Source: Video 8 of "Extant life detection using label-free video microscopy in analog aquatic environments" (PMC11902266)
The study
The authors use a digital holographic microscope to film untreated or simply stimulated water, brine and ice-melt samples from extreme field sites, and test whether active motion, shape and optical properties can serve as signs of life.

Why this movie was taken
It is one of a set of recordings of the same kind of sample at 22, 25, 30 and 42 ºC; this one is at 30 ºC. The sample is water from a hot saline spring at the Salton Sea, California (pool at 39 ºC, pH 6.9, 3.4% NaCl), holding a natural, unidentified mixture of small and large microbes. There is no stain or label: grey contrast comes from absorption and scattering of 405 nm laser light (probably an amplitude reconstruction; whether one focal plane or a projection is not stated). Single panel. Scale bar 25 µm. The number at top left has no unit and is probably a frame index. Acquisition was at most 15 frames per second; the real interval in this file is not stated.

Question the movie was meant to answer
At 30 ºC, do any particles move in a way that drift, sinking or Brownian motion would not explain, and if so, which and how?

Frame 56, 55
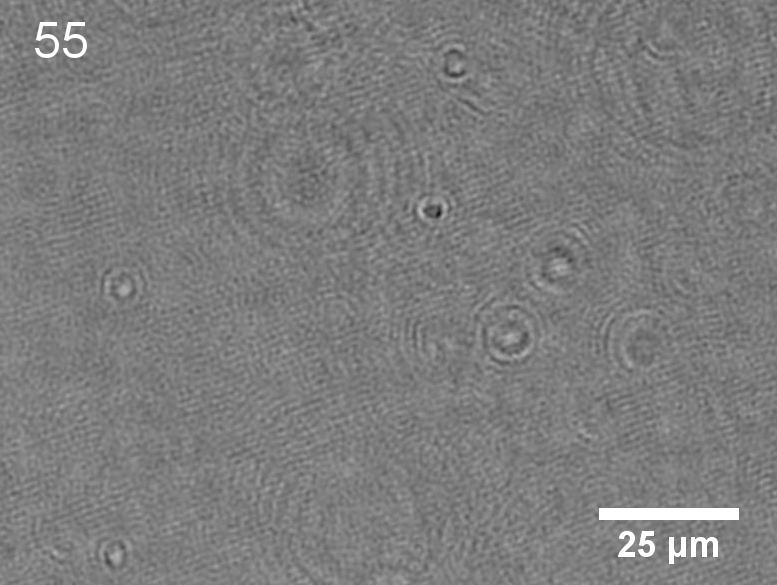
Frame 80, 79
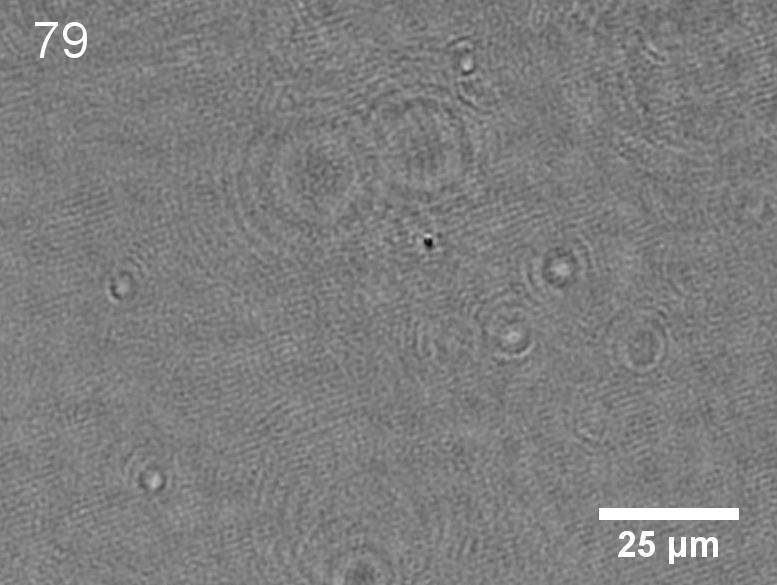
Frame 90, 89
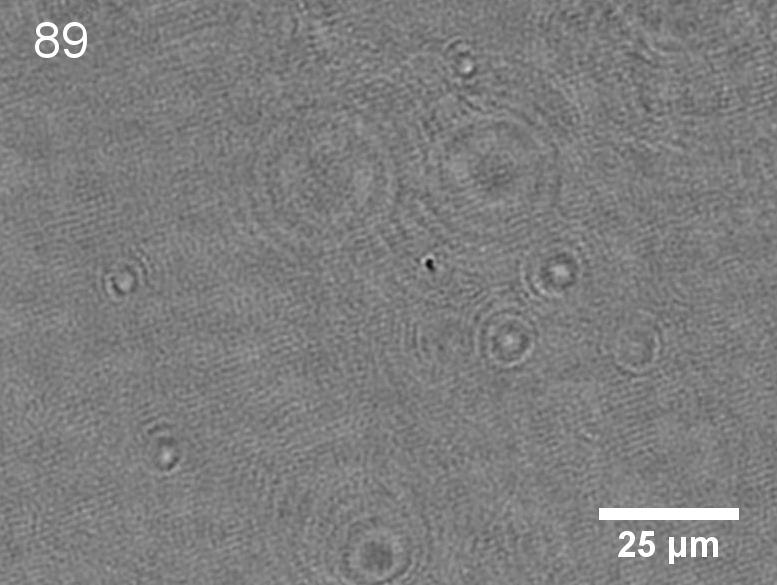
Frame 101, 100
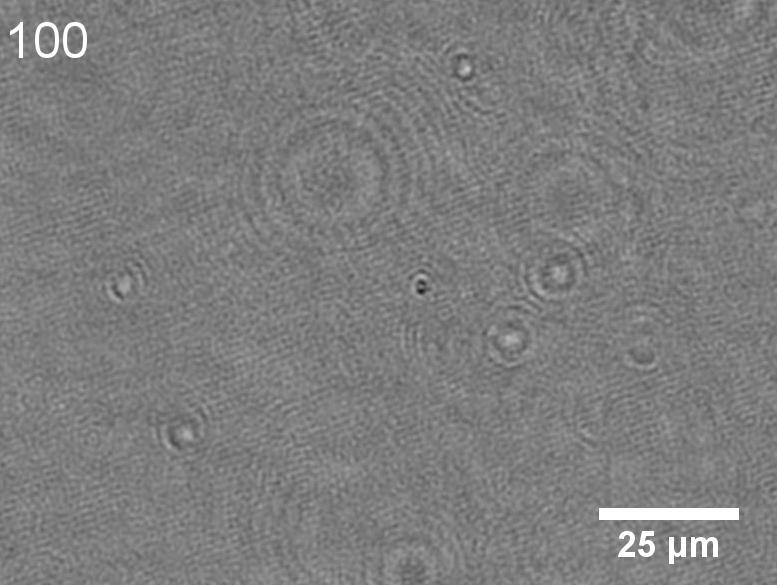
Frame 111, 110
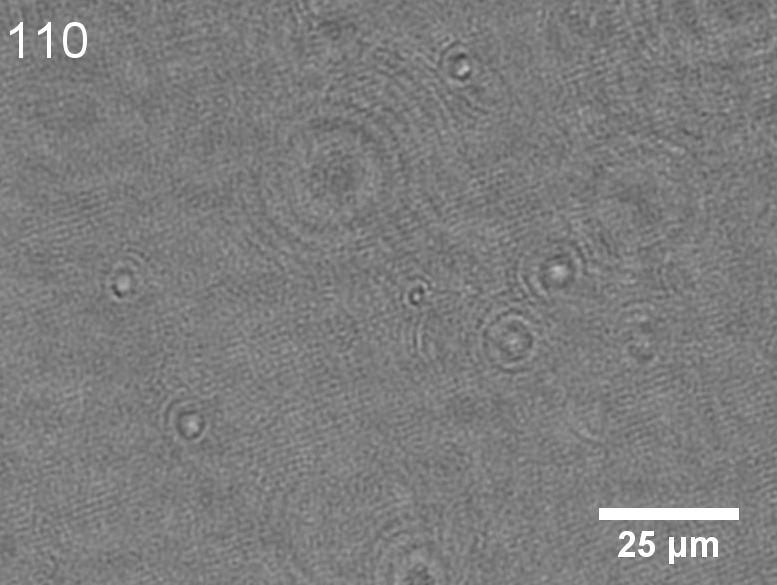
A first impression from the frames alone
The compact swimmer reverses by about 180°, retraces its path, then leaves at about 90°. Seen: the particle runs one way until about count 110, stalls at 110–122, then returns along nearly the same in-plane line. At count 130 it lies within about 2 µm of its position at count 89. By 147 it has backtracked roughly 14–15 µm, and after hovering it departs roughly perpendicular (167–278). The summary's 'only 4 µm net between 79 and 130' hides this. The core also runs partly backward: dark, double, bright-centred outbound (89–110), then bright-centred, double, dark on return (120–158). The optical states do not match at equal in-plane positions, so the depth retrace is partial. The return run looks faster (about 0.55–0.6 µm per count) than the early and late runs (about 0.3–0.4). Known: singly flagellated marine bacteria such as Vibrio run, reverse along their track and then flick by about 90°, and in some conditions back up faster than they advance. Inference: this track has that form. One cycle cannot exclude Brownian rotation during the stall or a U-turn in depth.

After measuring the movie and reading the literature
A hot-spring microbe backs up, pauses, turns
One of three swimming microbes tracked in a Salton Sea hot-spring movie turned back once, almost along its own path for about 13-15 micrometres, hovered, and left at roughly a right angle; this is probably ordinary run-reverse swimming, and the fast right-angle "flick" proposed by the first reader is not shown.

The question is whether a small particle in warm spring water reverses, retraces its path and then flicks through a right angle, as singly flagellated Vibrio do. The tests that would settle the mechanism (calibrated 3D tracks, true frame times, flagellar staining, many cells) cannot be run on this file. What follows rests on one event in one of three swimmers I tracked.

The movement is real. The cell swims down the field until about count 118, then heads back up. Whatever fit window is chosen, the in-plane turn is 159-170°. Over the next 13 to 15 µm it stays on average 1.2 µm from its outbound track. It hovers from about 147 to 165 and leaves at 71-89° to the return line. Passive neighbours in the same movie move several-fold less, so drift and Brownian motion do not explain it.

Several measurements go against the first reading. The return is not steadily faster: a short burst (0.87 µm per count) is followed by the early run's speed (0.37 against 0.36). The 'stall' is mostly swimming in depth, where the core turns from dark to bright. The cell crosses focus at places about 4 µm apart on the two legs, so the retrace in 3D is only approximate. A turn near count 42 was missed.

Reversal of the flagellar motor explains this best, at about 55%. About 180° turns also occur in the same spring at 25 ºC and in the paper's own run-reverse movies from Badwater and the cryopeg. But the 25 ºC swimmer retraces only loosely (3.1 µm on average) and exits at 37°; none of these three movies repeats the whole sequence. The room-temperature movie is no control, because it shows filaments at another scale. A tight loop in depth remains possible.

The flick is not supported. In Vibrio it follows motor switching by about 10 ms. Here the cell lingers for about 18 counts, perhaps a second, long enough for Brownian rotation to turn a micrometre-sized cell (inference from textbook values). One cycle cannot show alternation, and another swimmer in this movie turns about 80° with no reversal.

The paper reports motile cells at 30 ºC and names run-reverse swimming at other sites. Its Fig 6D plots the 25 ºC reversal without naming it. I could not find this cell in Fig 6E, and S8 Fig shows no flagella. The finding is a plausible further case of a well-known way of swimming, near the reversals and pauses of Pseudomonas putida, and of small interest.

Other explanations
1. Tight U-turn in depth, or a turn near a wall, about 20%. For: the cell is moving in depth when it turns; in-plane speed falls first; the depth retrace is inexact. Against: the kink is abrupt and the fastest in-plane motion follows at once.

2. Run-reverse-flick, about 13%. For: the order, about 164° then about 80°; S12 shows that such sequences can be seen with this method. Against: a flick follows motor switching by about 10 ms (PMC8478464), while this cell hovers about 18 counts; one cycle cannot show alternation; no sustained faster backward run.

3. Chance reorientation or another swimmer type (small flagellate, tumbling cell), about 10%. For: the same track has other slow turns (about 42, 147-165, 228-240), and several turns were inspected. A random 3D turn falls within about 19° of full reversal roughly 3% of the time (geometry).

4. Artefact (tracker swap, drift, Brownian motion), about 2%. Against: visible frame by frame and far above neighbours' motion.

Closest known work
Nearest: PMC11902266 (source, opened): run-reverse by small microbes at other sites, and a Salton Sea reversal plotted but not named in Fig 6D. Left as new: the measured angles, retrace and hover of one cell at 30 ºC, a detail and not a new behaviour.

PMC4659942 (opened at passages): 3D run-reverse-flick in V. alginolyticus and Pseudoalteromonas; P. putida shows reversals, pauses and two run speeds, the nearest match to reversal plus hover. Differs: cultured strains, many tracks.

PMC8478464 (opened at passages): V. cholerae turn peaks near 180° and 90° that alternate, variable speed. Differs: thousands of 3D tracks, about 94 µm/s, flick within about 10 ms.

PMC3707849 (opened at passages): 3-step flick versus run-reverse in V. coralliilyticus.

PMC12173485 (not opened, abstract only): run-reverse is often recorded in marine bacteria.

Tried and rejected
Refocusing for true depth: smooth at counts 10-58, usable near 103-123, mostly 0 elsewhere; used only qualitatively. Conversion to µm/s: rejected as firm, because repeats leave the interval unknown. Matching to Fig 6E: none. Sliding-window turn angles missed the reversal, because the step before it is under the 2 µm cut-off; segment fits were used instead. Neighbours r1 and r2 jump up to 5.7 µm and were not used as the passive standard. S6 as a negative control, which I first accepted, is withdrawn: filaments at another scale, with two false reversal hits on a filament. My first statement that S7 repeats the near-retrace is narrowed to a reversal only.

